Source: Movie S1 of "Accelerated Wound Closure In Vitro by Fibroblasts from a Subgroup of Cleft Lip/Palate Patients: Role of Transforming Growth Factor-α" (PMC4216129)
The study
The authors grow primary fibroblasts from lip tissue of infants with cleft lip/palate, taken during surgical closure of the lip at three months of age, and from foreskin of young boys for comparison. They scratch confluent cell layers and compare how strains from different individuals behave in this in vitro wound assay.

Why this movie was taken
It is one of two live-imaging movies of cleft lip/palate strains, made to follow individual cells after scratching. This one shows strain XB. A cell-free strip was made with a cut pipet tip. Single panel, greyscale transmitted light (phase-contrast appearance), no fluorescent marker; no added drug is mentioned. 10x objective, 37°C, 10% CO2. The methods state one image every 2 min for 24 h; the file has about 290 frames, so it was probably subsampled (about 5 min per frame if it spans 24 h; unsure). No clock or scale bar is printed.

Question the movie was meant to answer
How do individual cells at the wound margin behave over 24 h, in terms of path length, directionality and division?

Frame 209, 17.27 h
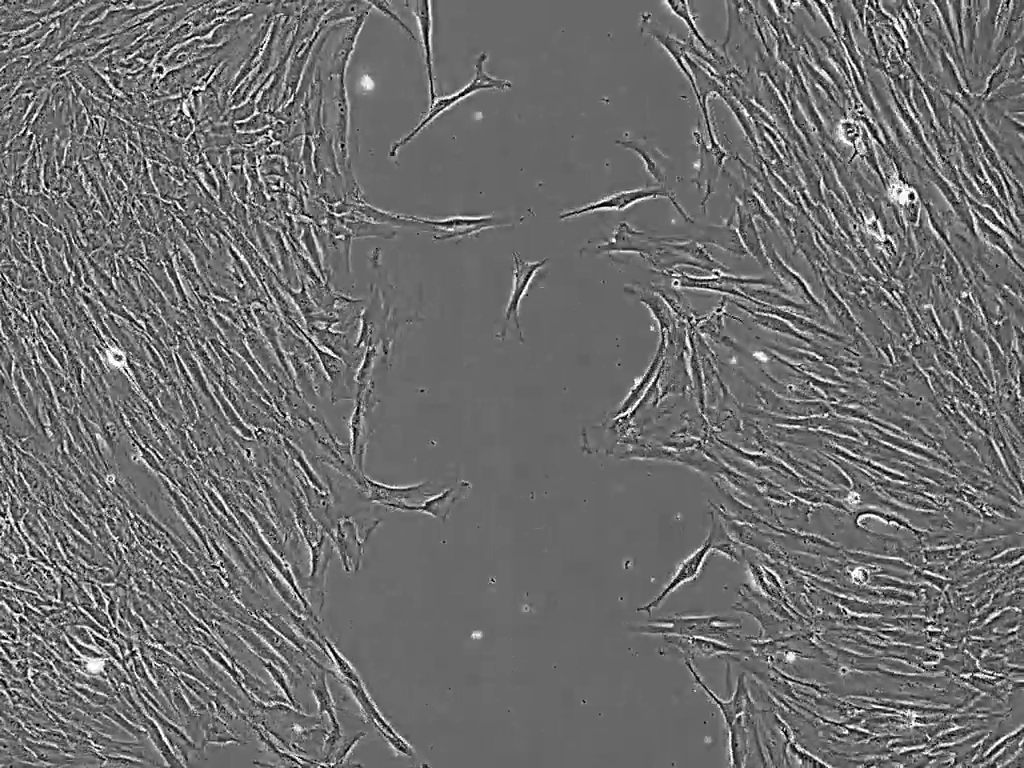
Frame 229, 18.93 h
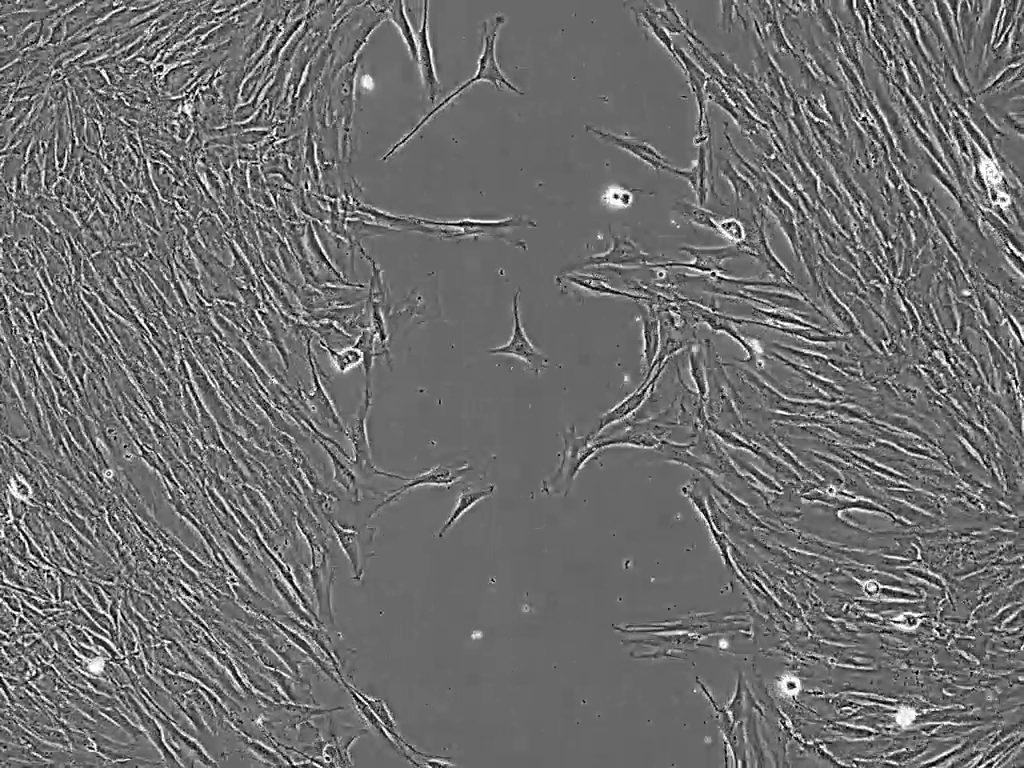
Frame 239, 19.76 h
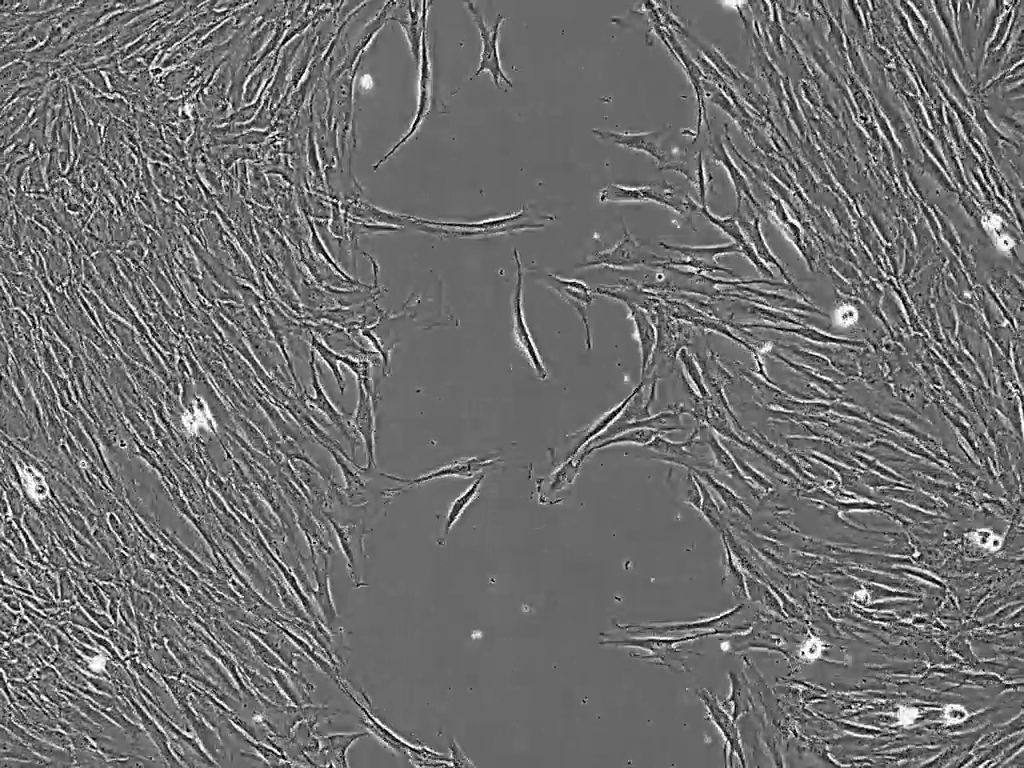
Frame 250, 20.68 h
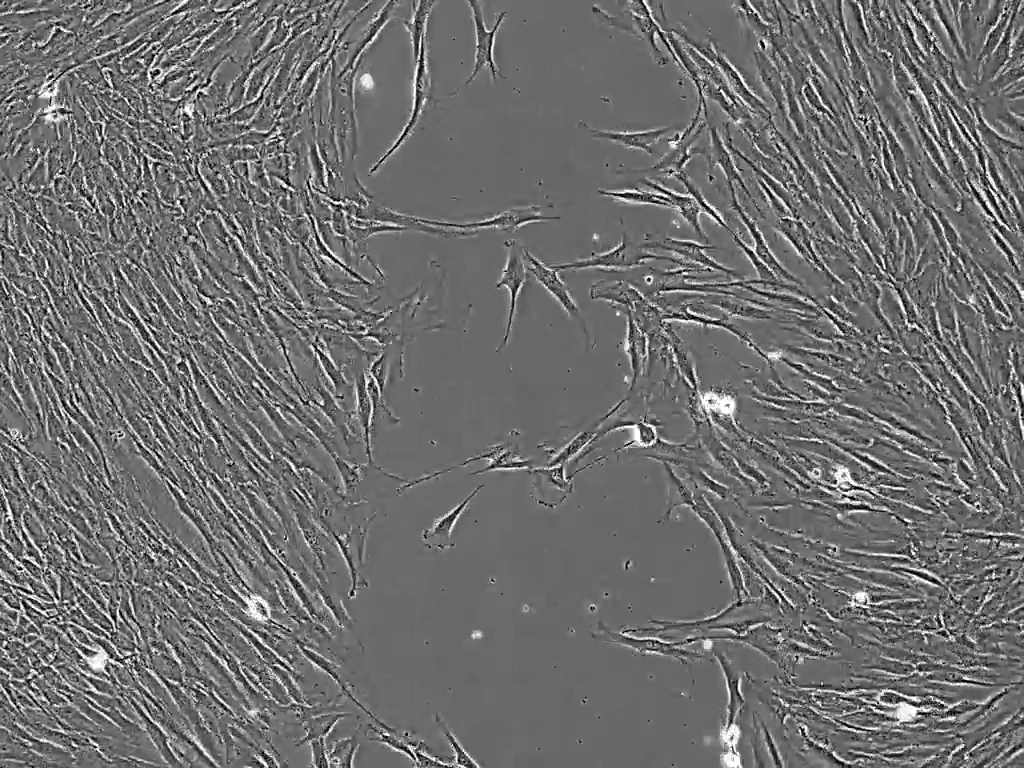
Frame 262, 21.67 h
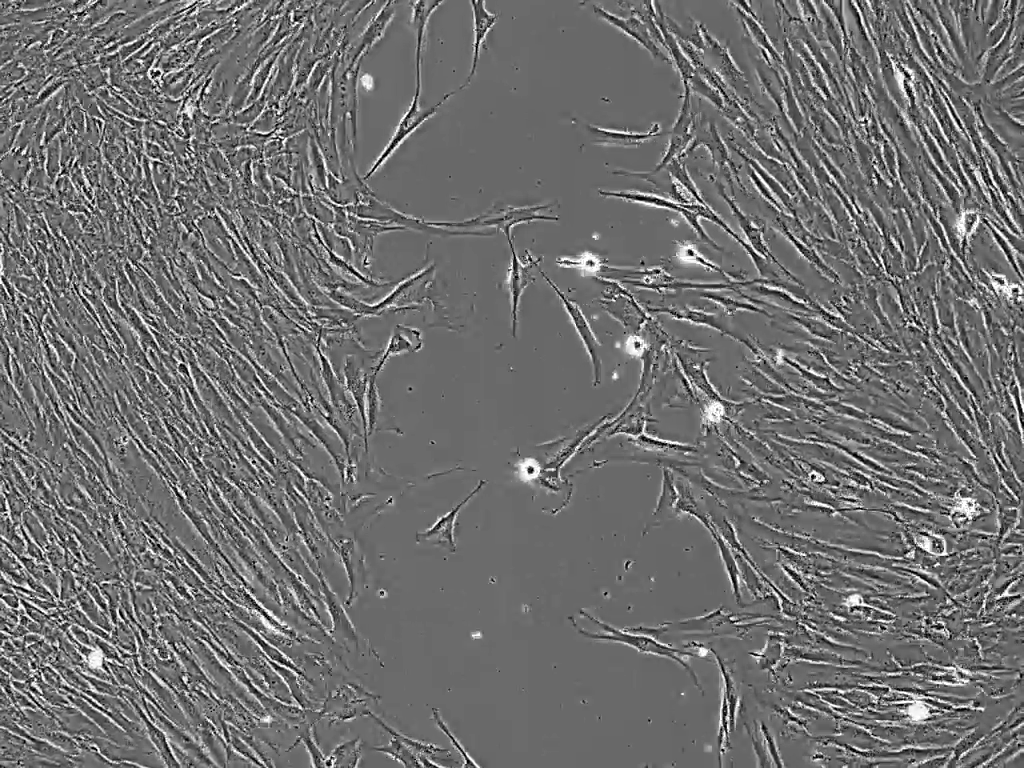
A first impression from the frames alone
Bays become smooth concave arcs lined by cells lying along the edge, and fill much more slowly than the points between them advance. Seen: from about 15 h the lower bay is bordered by spindles parallel to its edge, and it remains bare to 24 h while outgrowths on either side lengthen. One spindle that crosses it rounds at 17.52 h and flattens along the rim. Late in the movie the upper bare area is also rounded, edged by thin curved cells. Established: concave edges between pinned points often carry contractile actin arcs, and fibroblasts align along edges under tension. Inference: tension held between outgrowths may turn rim cells sideways, making a mechanically stable hole. This would explain local links without closure.

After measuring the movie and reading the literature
Curved fibroblast wound bays are not slower
In one field of one fibroblast strain, scalloped bare bays lined by edge-parallel cells do form and one bay floor stays put for 24 h, but across the whole margin inward-curved stretches fill no more slowly than outward points, and cells lie along straight edges just as much.

When a fibroblast layer is scratched, single cells and files of cells reach across and the surface between them is left as bays. The first reader saw late bays in strain XB as smooth arcs lined by edge-parallel cells, thought they filled far more slowly than the points between, and proposed that tension between outgrowths holds them open. Tension cannot be tested here: there is no actin, force or cutting data, and Fig. S1, which might show arcs, was unavailable.

The picture is right. Smooth concave arcs exist, some fitting circles of 50-70 px radius, though not in every frame tested. The named lower right bay is stubborn: its floor at y=590 sits at x=721 at both 0 and 24 h while neighbouring outgrowths gain about 140-270 px, and its area fell only 23% from 12 to 24 h. The spindle said to round and flatten in fact divides, and its daughters lie along the rim.

The rule is not right. Between 9 and 24 h concave edges advanced more than convex in 10 of 10 side-windows, beyond the bias that uniform growth would give. The measure does detect a synthetic margin in which only tips advance. Crossing outgrowths inflate bay filling, so the safe statement is that concave edges are not slower. Laggards do not generally stay behind, and the concave-walled middle chamber lost 77% of its bare area.

Edge-parallel alignment is real: 79-87% of local directions near the edge lie within 30 degrees of it, against 25-45% for artificial cuts. But it exceeded flat-edge alignment in only 0 and 2 of 10 late side-windows at the two scales, and is present in the first frames, when the scratch itself may contribute. It need not reflect an arc under tension.

Do edge-parallel cells mark slow stretches? Overall after 9 h, 9 of 10 side-windows agree, and 8 of 10 among concave edges. Flat edges do not (5 of 8), nor do early windows (3 of 6 and 2 of 6). I keep this as a suggestion, cause untested.

Movie S2 shows similar arcs by eye but could not be measured. The source paper shows scalloped margins and bare islands in Figs 1B, 4 and 6 without comment in the legends. Border alignment of fibroblasts is described in PMC8478414, tangential rim cells in PMC4799373 and chord-like filling of concave pores in PMC3764044. I judge this ordinary, known behaviour, with one slow bay chosen by eye.

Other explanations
1. Tension between outgrowths turns rim cells sideways and makes a stable hole (reader; about 10%). For: smooth arcs of radius 50-70 px, thin curved cells under the upper chamber, stationary floor of 1 bay. Against: concave faster than convex in 10 of 10 late side-windows, alignment not greater on concave edges, middle chamber closed 77%. Untested: actin, myosin, recoil.
2. Curvature-driven filling (about 35% as a contributor, not exclusive). For: concave > flat > convex at two scales, beyond uniform-growth bias in 10 of 10. Against: crossing outgrowths and tip retraction inflate it, so its size is uncertain.
3. Sheet orientation set beforehand (about 15% for the lower right bay). For: cells behind it have a coherent oblique direction. Against: rim direction differs from that at 60-90 px in most frames.
4. Scratch stroke aligned the edge cells (about 20% as a contributor to early alignment). For: alignment at 0-0.7 h. Against: still present at 15-24 h on new edges. Not separable here.
5. Segmentation artefact (under 5%): rejected by artificial cuts.
6. Selection: the bay was named because it stayed open (likely contributes); prospective test finds no general persistence.

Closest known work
Nearest: PMC8478414 (passages read): 3T3 fibroblasts keep circumferential alignment at the boundary of circular patterns, and it states that previous works showed the same for non-epithelial cells. Same: spindle fibroblasts lie along a border. Differs: confined patterns, no advancing wound.
PMC4799373 (passages read): fibroblasts at the edge of a gap in a 3D collagen tissue migrate tangentially along it, then close it on a fibronectin template, without a purse string. Same: tangential rim fibroblasts. Differs: 3D, no substrate in the gap.
PMC3764044 (passages read): primary human dermal fibroblasts fill pores as tensioned chords, consistent with curvature-driven growth. Same: concave borders fill. Differs: 3D scaffold, days.
PMC12527913 and PMC10482382 (passages read): epithelial concave edges form actin cables or edge-parallel adhesions, convex edges crawl; supports the reader's premise for epithelia only.
PMC4510701 (search abstract only).
Left as new: only a measured, single-field case in a 2D scratch of cleft-lip fibroblasts.

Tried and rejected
Mean advance along unlimited rays: inflated in bays by crossing outgrowths; replaced by medians, clipped means, 3 h windows and synthetic controls, then counted per side-window. First long analysis gave no output and was split. Movie S2 segmentation failed at two settings. Circle fits too intermittent to follow. The earlier claim that edge angle explains slow stretches irrespective of curvature was dropped: flat edges 5 of 8. No scale bar, so pixels only. Fig. S1 could not be opened.

